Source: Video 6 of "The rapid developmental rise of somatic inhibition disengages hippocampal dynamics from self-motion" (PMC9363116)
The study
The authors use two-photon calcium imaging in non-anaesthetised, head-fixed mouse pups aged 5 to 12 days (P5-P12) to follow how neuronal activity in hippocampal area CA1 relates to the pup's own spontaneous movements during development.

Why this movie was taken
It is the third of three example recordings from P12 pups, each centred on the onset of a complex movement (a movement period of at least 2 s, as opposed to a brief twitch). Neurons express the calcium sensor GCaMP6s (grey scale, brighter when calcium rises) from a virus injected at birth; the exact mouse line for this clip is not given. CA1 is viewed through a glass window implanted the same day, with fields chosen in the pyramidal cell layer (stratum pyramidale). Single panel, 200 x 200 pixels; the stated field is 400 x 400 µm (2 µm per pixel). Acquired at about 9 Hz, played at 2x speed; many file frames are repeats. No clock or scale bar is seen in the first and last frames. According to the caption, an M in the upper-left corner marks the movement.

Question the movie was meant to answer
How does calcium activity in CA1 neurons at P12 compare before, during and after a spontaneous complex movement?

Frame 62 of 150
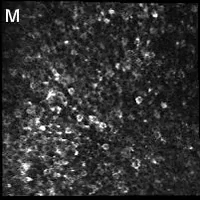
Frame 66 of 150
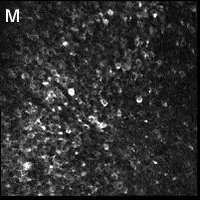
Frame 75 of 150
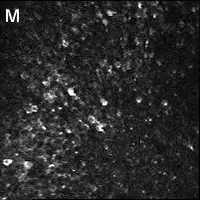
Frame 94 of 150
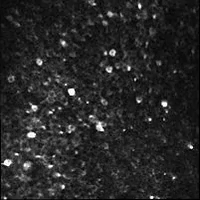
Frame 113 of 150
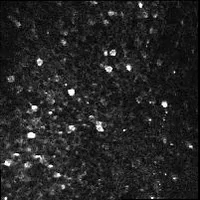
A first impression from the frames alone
Two response types around one movement: a few neurons have transients lasting about as long as M, others switch on and stay on. Frames show a ring just right of the middle that appears after M onset, peaks during M and sinks by about frames 89-110. An upper-left soma is bright around and during M and fades afterwards. Four other somata brighten during M or near its end and are still bright at frame 149. A single brief GCaMP6s transient should fade within a second or two, so the second group probably keeps firing while most of the layer is quiet. Inference: the brief cells may receive movement feedback, while the persistent cells may be interneurons or pyramidal cells that escape inhibition. The notes treat the movement-activated cells mostly as one group.

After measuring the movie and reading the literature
Some cells stay bright seconds after pups move
Around one movement of a 12-day-old mouse pup, some hippocampal cells flare briefly and others stay bright for seconds afterwards, but the responses look graded, and in a second movie of the same cells only two of the four named long-lasting cells do it again.

Just after birth a pup's movements excite CA1; by P12 they are followed by quiet, as the source paper shows. The first reader noticed that within this quiet some cells flare only around the movement while others stay on, and suggested two response types. The decisive test, many movements per cell in unclipped data with matched rest periods, cannot be run on these clips.

The observation holds. With repeated frames removed and local background subtracted, 4 of 4 named persistent cells are bright at frame 149 and 2 of 2 brief cells are near baseline. One correction: the distant cell was already bright at frame 1, faded, and came back on.

Fixed types are not supported. The brief cells decay with a time constant near 1.8 s, like events before the movement (median 1.8 s). Other cells lie between 2.2 and 4 s, and onsets spread through and after the movement. This graded picture rests on only 13 decay rates. All four persistent somata are partly clipped at display white; in unclipped pixels two decline and two stay flat. Events starting at the movement do last longer than earlier ones: 11 of 17 reach the end of this clip, but only 3 of 29 in video 5 and 2 of 17 in video 4.

Video 5 shows the same field around another movement (zero shift, r=0.73, control -0.11). Two of four persistent cells repeat, one decays and one does not respond; one of two brief cells repeats and one is silent. Across the field 6 of 169 cells have a raised late signal in both movies, against 0.9 expected. That expectation assumes equally active cells, and the two repeating named cells were also active before the movement in video 5, so a link to movement is unproven.

The P12 panel of Figure 3B appears to show this field: five landmarks match by eye. Two persistent cells show GCaMP without red interneuron label, two show no clear red, and another steadily bright cell at (99,126) is labelled. Labelling is incomplete, so cell type stays open.

A focal shift may contribute. Image structure differs before and after M more here than in videos 4 and 5, though there is no block-like step.

The paper scores cells only from onset to peak, so this persistence is not measured. The image of Fig. 3-supp 1 and several others were not opened. The nearest opened work is the source paper; long CA1 firing is known in adults and slices. What is left is modest: a few recurring long responders in one field.

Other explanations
1. Two stable response types (about 12%). For: 6 of 169 cells had a late rise >40 in both movies (21 in video 6, 7 in video 5; 0.87 expected, Fisher p=1e-5); (64,43) brief in both. Against: 2 of 4 persistent cells change; whole-list correlation only 0.16; the list was chosen for events, and the expectation assumes equally active cells. P1 and P4 were also bright and fading at the start of video 5, and P4 at the start of video 6, so they may simply be often-active cells with no special link to movement.
2. Persistent cells are interneurons (about 25% for any one; not exclusive). Fig. 3B P12 appears to be the same field: five GCaMP landmarks align with one 3-4 px offset, by eye. P1 and P4: GCaMP, no tdTomato; P2, P3: no clear red; (99,126), bright before and after M, is tdTomato-positive. Incomplete viral labelling means no red is not proof of a pyramidal cell. Cells overloaded with indicator or calcium are also possible.
3. Focal-plane shift at M (about 12% as main cause). For: fine structure pre/post r 0.46-0.54 vs 0.75 and 0.95 within epochs; with event cells masked, coarse structure 0.58 vs 0.76 and 0.91, the largest mismatch of the three P12 movies; dips during M. Against: no block-like step, staggered onsets. Partial contribution not excluded.
4. Clipping and slow indicator alone (about 15%): against for P3, P4; plausible for P1, P2 in video 6.

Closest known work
Nearest opened: PMC9363116 (source, same movies): movement-associated cells and post-movement quiet as population results. Left as new: durations of single-cell responses, and 2 of 4 cells repeating theirs in videos 5 and 6. PMC7046583 (opened, passages): adult rat CA1 trilaminar GABA cells fire less during movement and in prolonged bursts in slow-wave sleep; shares state-dependent long firing, differs in age, species and direction. Search openings only, not opened: PMC6428725 (CA1 interneuron dendrite calcium in locomotion and immobility, awake mice), PMC12714023 and PMC7072216 (intrinsic persistent firing in CA1, slices or in vitro), PMC6861217 (OLM plateau potentials). Searches 22, 23, 24, 35, 39 gave no post-movement sustained cells in P12 CA1; coverage is titles and abstracts of open papers.

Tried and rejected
Two groups in decay rate: no gap seen, but n=13 in video 6. Repeated frames and lateral drift as cause: removed, shift <=0.3 px. Videos 5 and 6 overlapping in time: no duplicate frames, best r=0.79. Stable response across all cells: weak (Spearman 0.21 during M, 0.16 late); 4 of 169 respond >40 during M in both movies vs 1.2 expected, p=0.02. Quantitative tdTomato read-out: figure files not available to scripts.

